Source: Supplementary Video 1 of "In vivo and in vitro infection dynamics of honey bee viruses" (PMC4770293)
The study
The authors give mixtures of honey bee viruses to caged, newly emerged bees and to AmE-711, a cell line derived from honey bee (Apis mellifera) embryos, and follow how each virus fares over time.

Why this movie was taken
It follows cultured AmE-711 cells treated with the mixture of four viruses, SBV (sacbrood bee virus), IAPV (Israeli acute paralysis virus), DWV (deformed wing virus) and BQCV (black queen cell virus); the label V(+) marks the virus-treated culture. A movie of untreated cells also exists. Single greyscale transmitted-light view that looks like phase contrast; no fluorescent marker. Untreated healthy cells in this line are described as fibroblast-like, with long extensions. A clock in days is printed at the right and starts at day 0.0; frame interval and scale are not stated. Whether the inoculum was virus particles or viral RNA is not stated for this movie. The file ends with a text credit card.

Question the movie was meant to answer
Do the shape, attachment and behaviour of the cells change over the days after the virus mixture is given, and if so, how and when?

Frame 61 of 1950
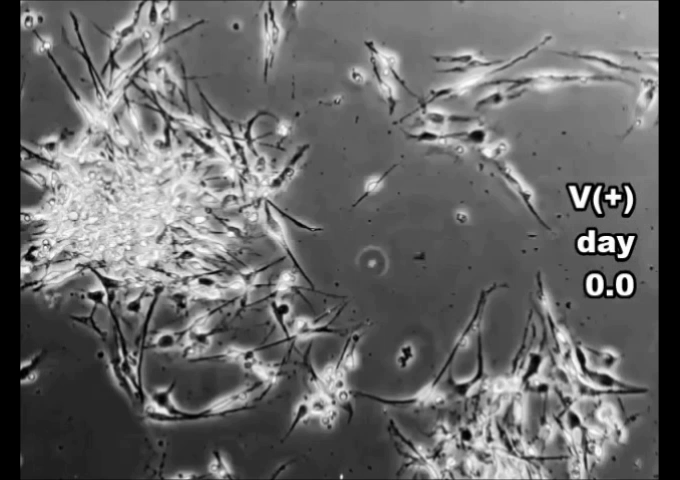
These honey bee embryo-derived AmE-711 cells are attached and spread at day 0.0, with no sign yet of widespread collapse. Spindle-shaped and branching cells send long, thin processes across the dish. Some lie singly, some line up end to end in strands, and many pile into dense colonies whose thickness makes them bright in phase contrast, with processes radiating from the margins onto open substrate. Such shapes depend on microtubules and actin holding the extensions out and on adhesions anchoring them, probably under tension where strands bow between anchor points. A few small, round, refractile cells sit on or beside the colonies; they could be dividing, loosely attached or dying, so some rounding is part of the baseline.

The culture has been given four positive-strand RNA viruses, SBV and DWV (iflaviruses) and IAPV and BQCV (dicistroviruses). From other work, such genomes are translated directly in the cytoplasm, copied on remodelled membranes and packaged into new particles, often at the cost of host protein synthesis. The experiment asks whether that burden makes the cells retract, round up, detach or lyse, and when. Nothing here reveals infection itself: early replication would be invisible without a marker, and four viruses together cannot be told apart by cell shape.

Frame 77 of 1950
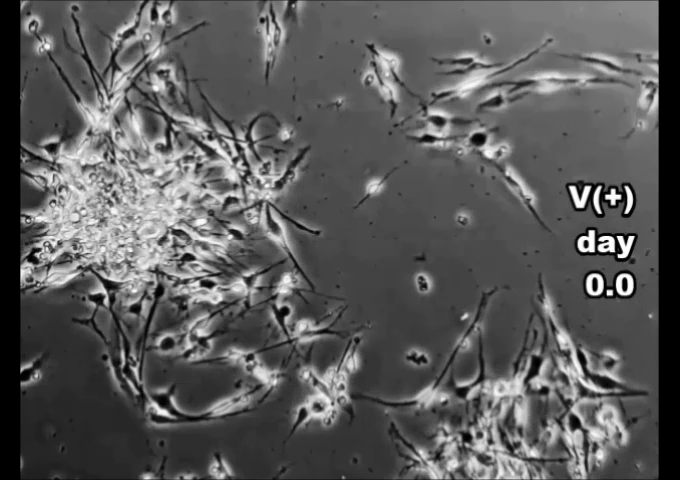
The cells are still holding their adhesions and extensions while making small local adjustments, all within the day 0.0 reading. Spindle cells in the strands, the radiating processes and the bowed bridges keep their anchor points, so there is no general retraction or lysis. At the lower margin of the large colony, the dark end of one long process thickens progressively into a fuller body while the process stays extended. Cytoplasm, perhaps with the nucleus, is probably gathering there, as happens when a cell body moves along its own extension. In the strand across the open area, a dark cell body becomes rounder and more compact but keeps its place, and a small refractile cell comes to lie against a neighbouring spindle cell, suggesting loose attachment.

The colony's dimming fluctuates with illumination or focus, so it is not evidence of cell loss. These isolated changes fit normal motility; a viral cause cannot be inferred this early.

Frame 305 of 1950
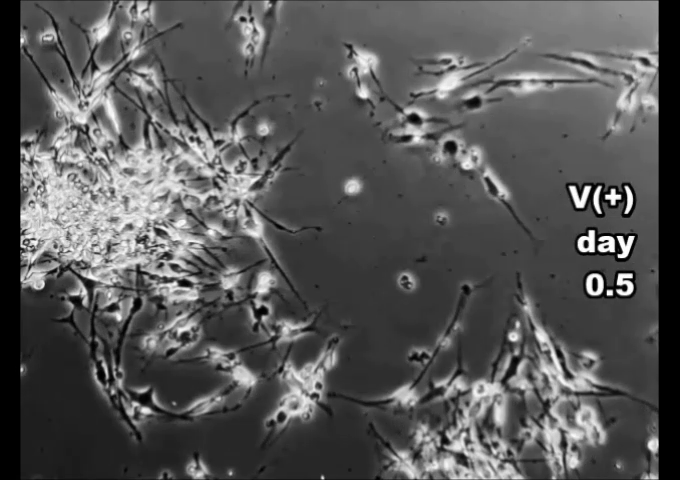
By the day 0.5 reading the culture is still anchored and actively remodelling, but two single cells have changed without recovering. The lone spindle cell in the open area pulls in its processes early in the interval, becomes a bright sphere with at most a thin tail, and stays round without visibly dividing. Its adhesions have probably weakened while cortical actomyosin rounds it up. Failure to re-spread makes brief mitotic rounding less likely. Below the large colony, a dark, round cell turns pale within about an hour, some three to four hours into the record, while its neighbours keep their contrast; it remains a faint, granular body. It has probably swollen or lost cytoplasm, as a lysing cell would. Early death, stress and poor contact with neighbours all remain possible, so two cells cannot implicate the viruses.

Other cells are still extending. At the large colony's margin, a hooked process reaches farther outward, and a spindle cell at the bend of the bowed bridge pushes a tip onto open substrate. On the smaller colony, a dark cell body sits near the end of a long extension with a thin process ahead of it, which fits migration.

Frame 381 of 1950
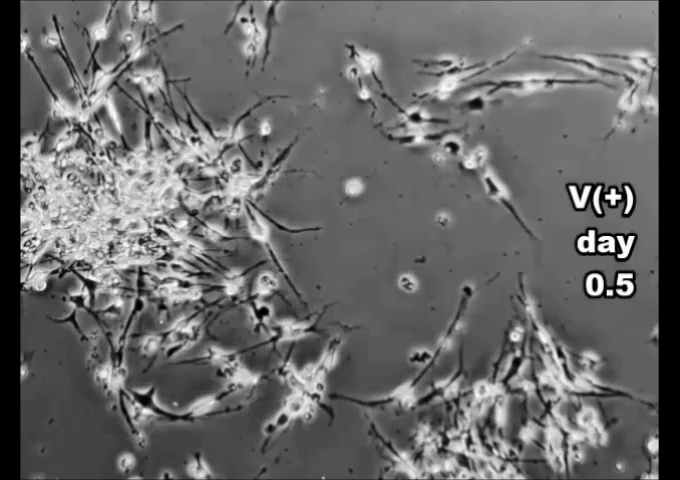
A cell bridging the large colony's lower margin and the bend of the bowed strand collapses within the day 0.5 reading, while most neighbours hold on. Its long process first stays smooth and dark, then becomes beaded and breaks into faint fragments, and its thick lower body turns into a bright, rounded mass. The whole change takes less than two hours and is not reversed. Beading probably means that microtubules failed and membrane tension pinched the process into pearls; fragments left along its path fit degeneration better than orderly retraction for division or migration. Over the same time, the far end of the tip pushed out from the bend pinches off as a separate bead.

The adjacent process, with its dark body near the colony, stays extended, so the failure is cell by cell. The isolated sphere still has not re-spread. A separate round cell drifts in below the bridge and then settles, showing that loose cells are present, though its origin is unclear. Viral injury is possible, but background death could explain so few losses.

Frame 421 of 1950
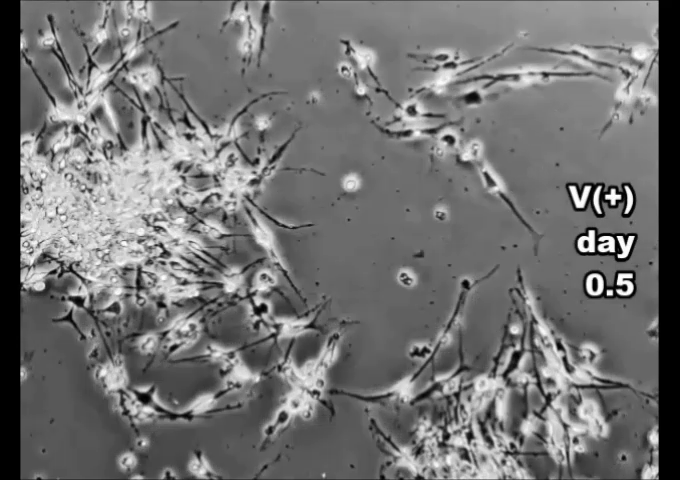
The second process bridging the large colony and the bend of the bowed strand now fails too, having held when its neighbour collapsed. The cell keeps a smooth, taut extension for the first half of the interval. Then, in a step of well under an hour, the stretch below its dark body disappears, leaving faint specks along its path. The body shrinks to a small round knob on the short stub still attached to the colony. Abrupt loss after a long stable period suggests that an adhesion or the process itself gave way, perhaps under tension or as its microtubules failed. The residue favours breakage over orderly withdrawal. At about the same time, the spindle tip that had been pushing onto open substrate from this bend becomes beaded and breaks up.

A third process, from the branched cells at the colony edge to the same bend, stays extended, as do most cells elsewhere, and the isolated sphere remains round. Losses clustered at one bend may share a local cause, such as altered tension or death of a contact; viral injury remains possible but unproven.

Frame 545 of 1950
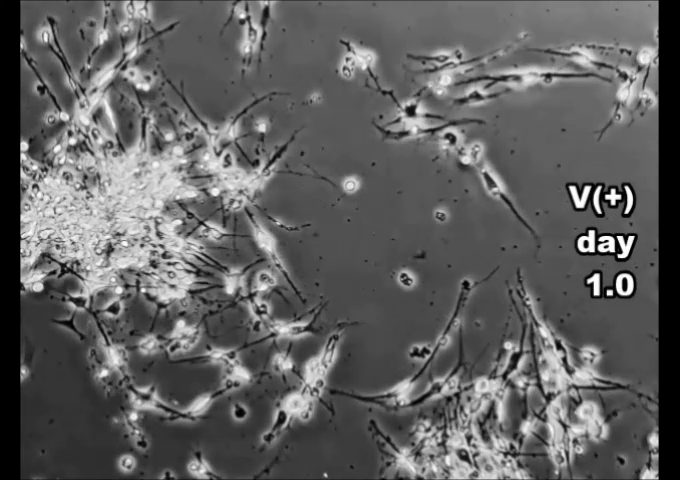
Process failure is no longer confined to the bowed bridge: as the clock passes from day 0.5 to 1.0, cells around much of the large colony lose extensions. Along its upper and lower margins, interlaced processes thin out or break into dots, gaps open between the core and its outlying cells, and small refractile spheres accumulate. The hooked outer process becomes beaded, as do two processes in the upper strand, probably because their microtubules are failing. The change builds gradually, and a dark round cell appears below the bowed bridge midway through, its origin unclear.

Other cells remain active. In the upper strand, one compact dark cell thins back into a slim spindle, so its compaction was at least partly reversible, while the rounded dark cell in the diagonal strand stays compact. At the junction of the two strands, a cell lengthens its process. A thin colony process reaches almost to the isolated sphere, which stays round.

This patchy, widening loss fits an early cytopathic effect, with cells differing in infection timing or resistance, but crowding or culture stress could contribute.

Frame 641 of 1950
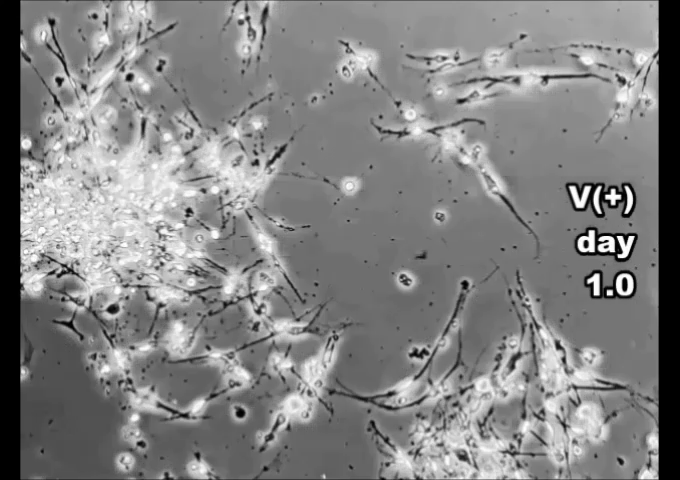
Cell collapse now spreads through both the large colony and the strands during the day 1.0 reading, while some neighbours still hold their shape. At the colony's upper margin a bright spindle cell shortens and rounds up midway through. In the gap beside the core, crossing processes break down and leave a dark clump with specks, probably cytoskeletal failure followed by disintegration.

In the upper strand, a rounded cell whose processes were already beading slides along the line of its own process for about an hour, then turns granular and leaves beaded remnants; residual tension probably pulled it in once an anchor failed. In the diagonal strand, the compact dark cell breaks down into a pale, granular lump. Later, the dark cell at the junction becomes a refractile sphere in little more than an hour, probably through loss of adhesion with cortical contraction; division is not seen. The two-armed cell beside it keeps its newly lengthened process.

The smaller colony's processes also look more beaded, yet its tall bundles persist, as do the strand's long trailing spindle and the three-pronged cell below the large colony. This staggered, widening failure strengthens the case for a cytopathic effect: the untreated companion culture keeps its processes at the same reading.

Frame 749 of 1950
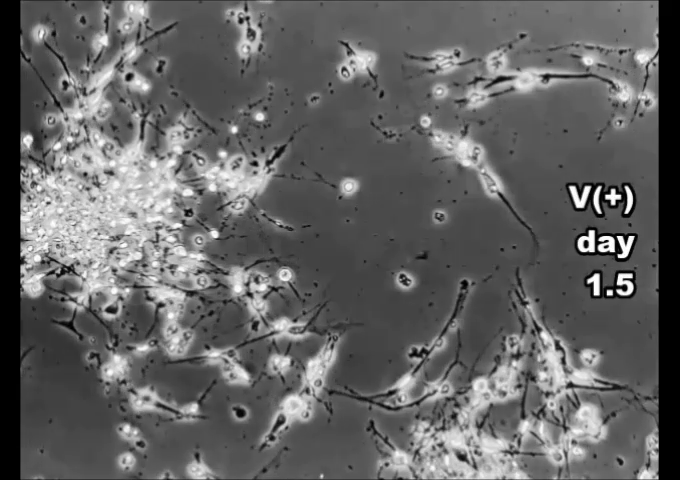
Cells that had resisted so far are now giving way, and the strands linking them are breaking as the clock passes to day 1.5. At the diagonal strand's junction, the two-armed cell loses one arm, then the other beads into specks, while its remains draw up into a lumpy mass against the neighbouring cells. The thin link to the next cell group is also lost. Cytoskeletal failure probably releases the strand's tension, letting attached cells recoil.

The long spindle on the large colony's margin stays taut for most of the interval. Then its process toward the colony vanishes in less than half an hour, and the body becomes a refractile sphere that is drawn outward toward the opposite tip, where a short, dark piece of process remains. The colony-side anchor therefore failed first, and tension left in the outer process probably pulled the rounding body along. This brief collapse after prolonged stability suggests a threshold loss of adhesion or cytoskeletal support. The bowed bridge separates into clumps, and gaps widen around the colony core.

The trailing spindle, the three-pronged cell and the smaller colony's bundles still hold, so susceptibility or infection timing probably differs. Little re-spreading is evident, which fits progressive cytopathic injury better than reversible motility, though not proof of viral cause.

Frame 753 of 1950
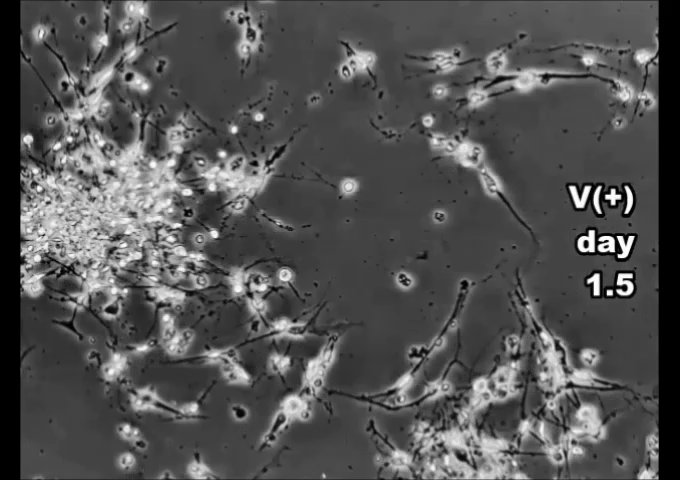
The culture is essentially holding its state over this very short interval, still within day 1.5. The three-pronged cell, the trailing spindle and the smaller colony's tall bundles keep their processes, and the isolated sphere stays round. The surviving cells' adhesions and cytoskeleton therefore still support them, even after their neighbours' collapse.

The only suggestion of movement is in a cluster of rounded cells beneath the large colony, where the gap between the cluster and the colony edge looks slightly clearer. Rounded cells probably have few adhesions left and can shift easily, but the change is too small to call detachment. The large colony's core looks dimmer and more textured mainly because focus or illumination varies, so this is not evidence of thinning or lysis. Together with the earlier notes, this pause fits abrupt, cell-by-cell failures separated by quiet periods, and it adds nothing for or against a viral cause.

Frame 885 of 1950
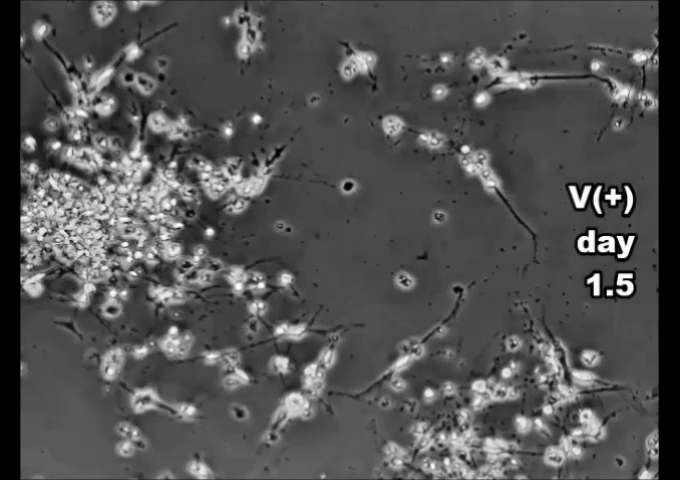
Failure now reaches deeper into the colonies. Around the large colony, gaps open along the upper and right margins and a cleft separates an upper group from the core, while marginal clumps draw together, probably because cell-cell and substrate adhesions are failing while remaining cortical tension pulls the pieces compact. The core turns coarsely granular late in the interval as the view darkens, so focus or illumination may exaggerate how far its cells have separated.

The isolated sphere abruptly turns from refractile to phase-dark early on, within about 40 minutes, and stays dark in place while nearby cells remain bright. It has probably died, through membrane failure or condensation, so rounding was not a recoverable pause for this cell. In the diagonal strand, the sphere at the broken end jumps outward and then quickly becomes broader and granular, which could mean that it swells.

The smaller colony also yields: a forked process bends and breaks, crossing processes disappear, spheres accumulate, and one tall bundle beads and loses its tip. The other bundle, the trailing spindle and the three-pronged cell still hold. This staggered, colony-wide collapse fits cytopathic injury; the untreated companion culture keeps its colony and processes at the same reading.

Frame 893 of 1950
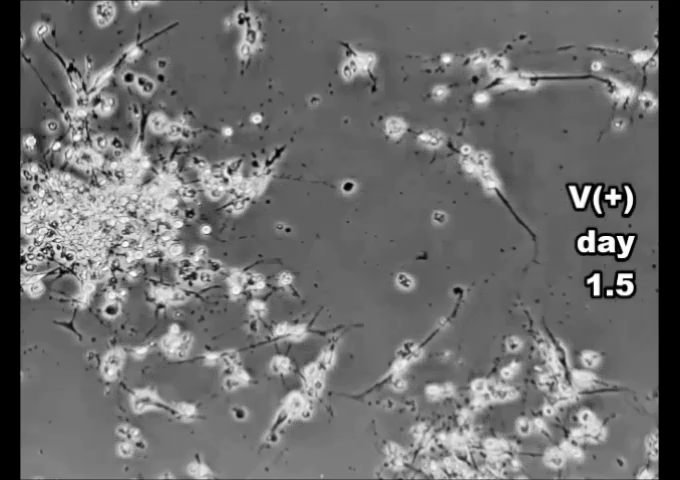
The culture holds its state over this very short interval, still within day 1.5, with no new wave of collapse. The trailing spindle, the three-pronged cell below the large colony and the smaller colony's remaining bundle all keep their processes, so their adhesions and cytoskeleton still bear load. The isolated sphere stays phase-dark in place, consistent with lasting death.

Two loose, rounded cells at the smaller colony's edge seem to come slightly closer together, as weakly attached cells can, but this is too slight to count as detachment or fusion.

The large colony's core loses its sharp granularity and looks more continuous as focus and brightness shift, so its texture is a poor guide to cell loss; the gaps and clumps around its margins persist and remain the firmer evidence of damage. This pause neither strengthens nor weakens a viral cause.

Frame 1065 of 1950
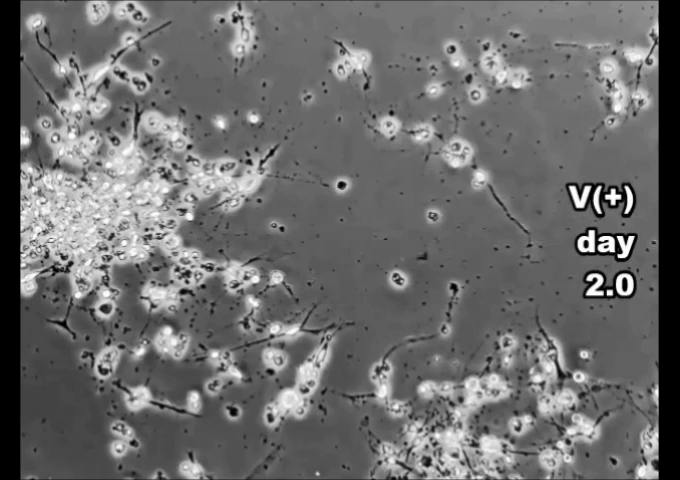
Several of the last load-bearing cells fail as the clock passes to day 2.0, and their extensions lose tension. In the upper strand, the long taut process is still intact early on, then beads and vanishes, leaving separate round cells and specks. The smaller colony's long extension, which ends in the dark knob, also goes slack early. The cell at its base compacts and shifts toward the colony, so the straight process becomes a thin, bent, beaded thread still fixed to the knob, probably residual membrane or cytoskeleton that carries little tension.

The spindle bundle between the colonies draws in its lower processes. The trailing spindle holds until late, then its body draws into refractile spheres while its tail thins and beads. Below the large colony, one cell of a linked pair finally rounds up against a bare, dark process, so a visible extension need not mean a healthy cell.

The smaller colony's surviving bundle narrows, while the three-pronged cell still holds. With more specks around the colonies and no clear re-spreading, this fits progressive cytopathic death; the untreated companion culture keeps its long processes at the same reading.

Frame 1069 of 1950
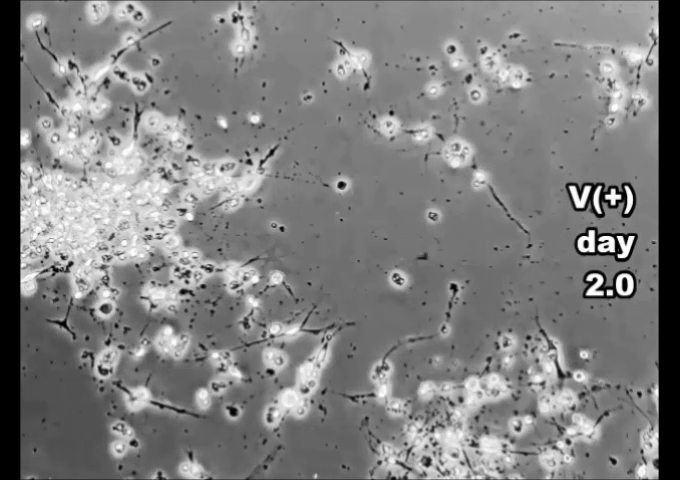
The culture mostly holds its state over this very short interval, still within day 2.0. The three-pronged cell keeps all three arms, the smaller colony's remaining bundle stays extended, and the bent thread running from that colony's edge to the dark knob stays in place. The last adhesions and cytoskeletal supports therefore do not fail in this interval.

The clearest movement is below the large colony, where the refractile, two-lobed cell near the end of the bare dark process shifts slightly outward, while the process and the rounded body at its other end stay put. That cell is probably held by few adhesions, so it can be nudged by medium flow or its own weak contractions. It remains close by, so this is not clear detachment, and its lobes alone do not show division.

The large colony's core looks smoother because focus and brightness shift, not because cells recover. This pause adds nothing for or against a viral cause.

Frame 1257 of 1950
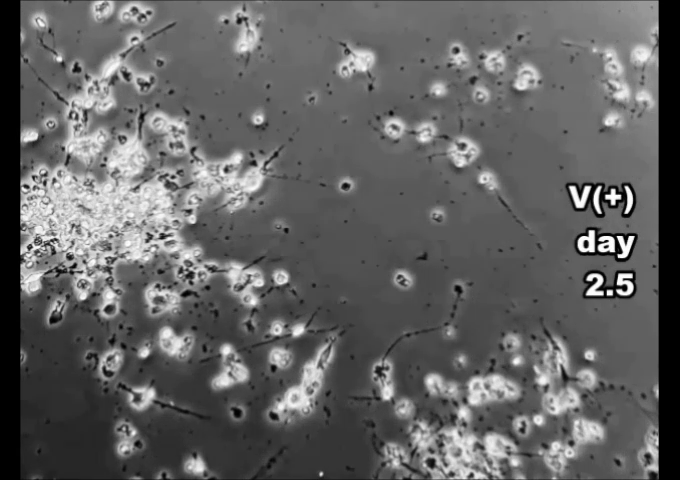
The three-pronged cell, one of the longest-lasting spread cells, finally fails as the clock passes to day 2.5. Its arms hold early, become thin and pale midway, then give way within a short step, leaving a small dark body. This probably reflects cytoskeletal and adhesion failure after a long decline. A second dark body then appears nearby, and only one teardrop-shaped body remains at the end, so whether it is this cell's remnant or another displaced cell is uncertain.

In the upper strand, the outer process is already beaded along much of its length; it keeps its line until late, then its beaded part is lost and only a short, pale rod remains. Below the large colony, a loose rounded cell drifts early to a neighbouring clump and joins it, and later another joins the colony's outer lobe from above, probably by passive sticking rather than directed migration.

Late on, dark-edged rounded cells and gaps emerge at the large colony's outer side, although changing focus exaggerates the granularity. The smaller colony draws into clumps as fine processes disappear. The bent thread and a few extensions persist, perhaps as residual scaffolds. No clear re-spreading is seen, consistent with progressive cytopathic death, not proof of its viral cause.

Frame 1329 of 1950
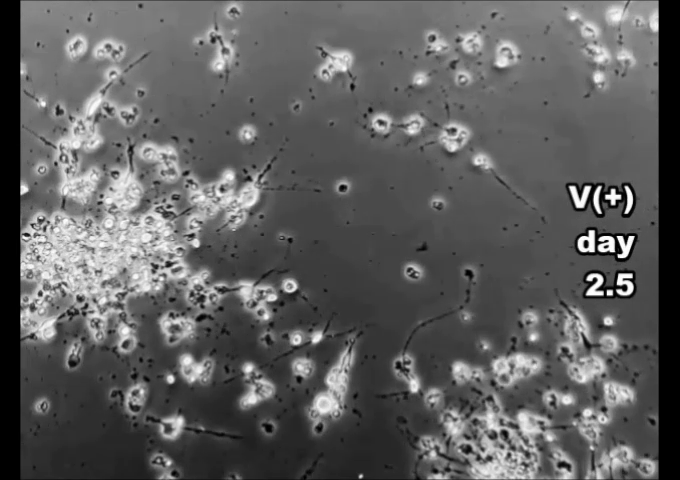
The culture is mostly in a late, slow phase, with the collapsed cells and residual extensions holding together at day 2.5. Early in the interval the whole field turns by about eight degrees in one step, so the shared displacement of colonies and debris is not migration or detachment.

Relative to their neighbours, the bent thread, the strand's beaded tail and the bare dark process below the large colony all stay put. They are probably residual membrane and cytoskeleton still stuck to the substrate, so their persistence does not show that their cells are alive. The teardrop-shaped body and the phase-dark sphere also persist, without recovery.

The clearest change is in the spindle bundle between the colonies. Its lower end rounds gradually into a large refractile sphere while the paired processes above remain, probably as adhesions weaken and the cortex contracts. The lone round cell beside the large colony keeps its size and bright rim, so its membrane probably still holds. No cell clearly re-spreads, but cause remains unresolved.

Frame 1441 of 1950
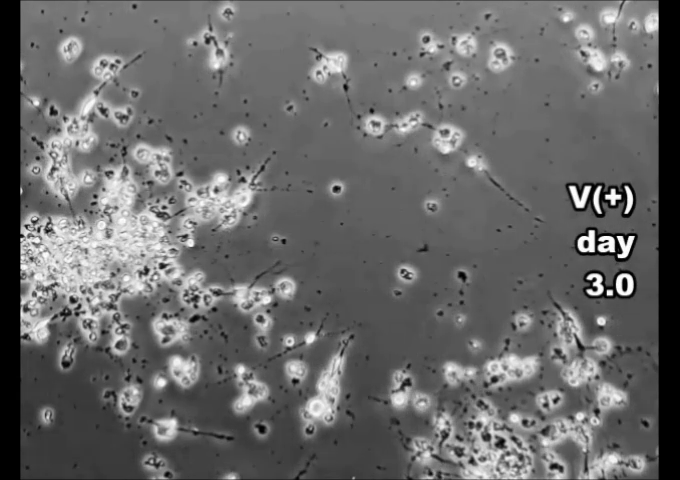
The bent thread, one of the last long extensions of the smaller colony, fails late in the interval, after the clock has passed to day 3.0. It keeps its shape through a long quiet stretch, then its lower arc vanishes in one brief step, leaving specks and the dark knob at its far end. The rounded clump at its base shifts slightly away from it, toward the smaller colony, at about the same time. That shift looks like recoil, so the slack thread may still have tethered the clump. Slow decay of membrane and cytoskeleton probably weakened it until it broke or came loose.

Nearer the large colony, fine beaded threads fade early. The lone round cell there abruptly broadens, its area growing by about three quarters in roughly a quarter of an hour while its neighbours keep their size, and it stays broad with a textured centre. This is probably swelling, perhaps from failing ion control, because a focus change would alter its neighbours too. The spindle bundle, the strand's tail and the bare dark process persist. No cell clearly re-spreads, and viral cause remains unproven.

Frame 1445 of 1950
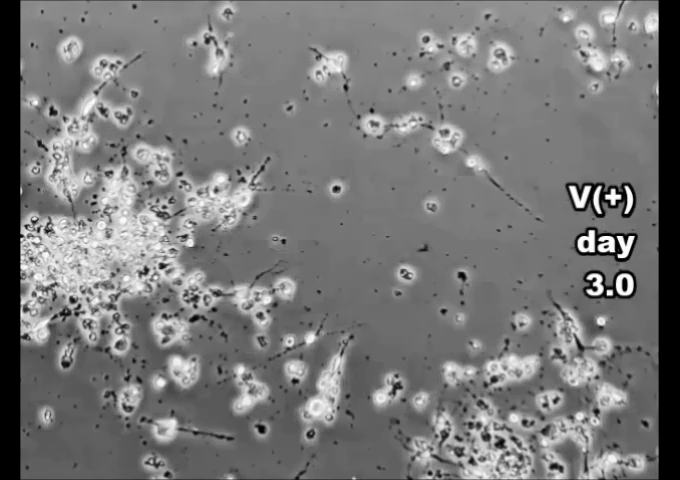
One weakly held cell group shifts during this short interval at day 3.0, while most of the collapsed culture stays in place. In the small clump between the spindle bundle and the smaller colony, the refractile sphere moves outward to the side where a short, dark process had been, and the clump's dark material is rearranged. The process is no longer visible, although the separate round cell beside the clump barely moves, so this is a local shift. The process probably gave way or was drawn in, changing the balance of residual tension and adhesion; slight medium flow could also have turned a loose clump. Neither the shift nor the two-part outline shows migration or division.

The spindle bundle's paired processes, the strand's beaded tail and the bare dark process remain anchored. No cell re-spreads, so this fits continuing decay of attachments, without bearing on viral cause.

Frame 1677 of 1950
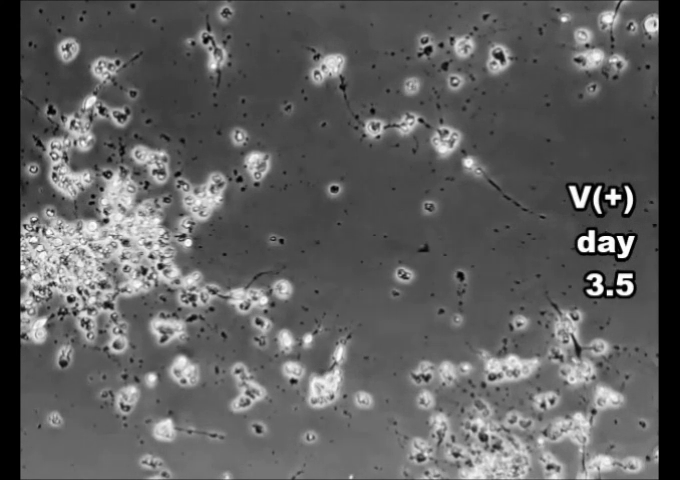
The dying culture is now breaking into separate clumps as the clock passes from day 3.0 to 3.5. First, the large colony's outer lobe stretches along its dark process. A cluster then splits off and settles near the process's former tip, probably because contact with the colony failed while residual tension still pulled outward. More slowly, the rest of the lobe compacts and a gap opens between it and the colony core.

The spindle bundle holds through the early interval, then collapses in a brief step into a broad basal clump with a narrow upper remnant, and the clump keeps changing shape. Adhesion failure probably let remaining cortical tension or elastic recoil gather the cells. The small clump beside it breaks up early, and its pieces apparently come to rest on opposite sides, probably as loose cells carried passively.

A beaded thread nearby fades, but the strand's tail and the bare process, now thinner, remain. No cell clearly re-spreads. The untreated companion culture still holds its colony together and keeps its processes at these readings, so age in culture alone does not explain the breakup.

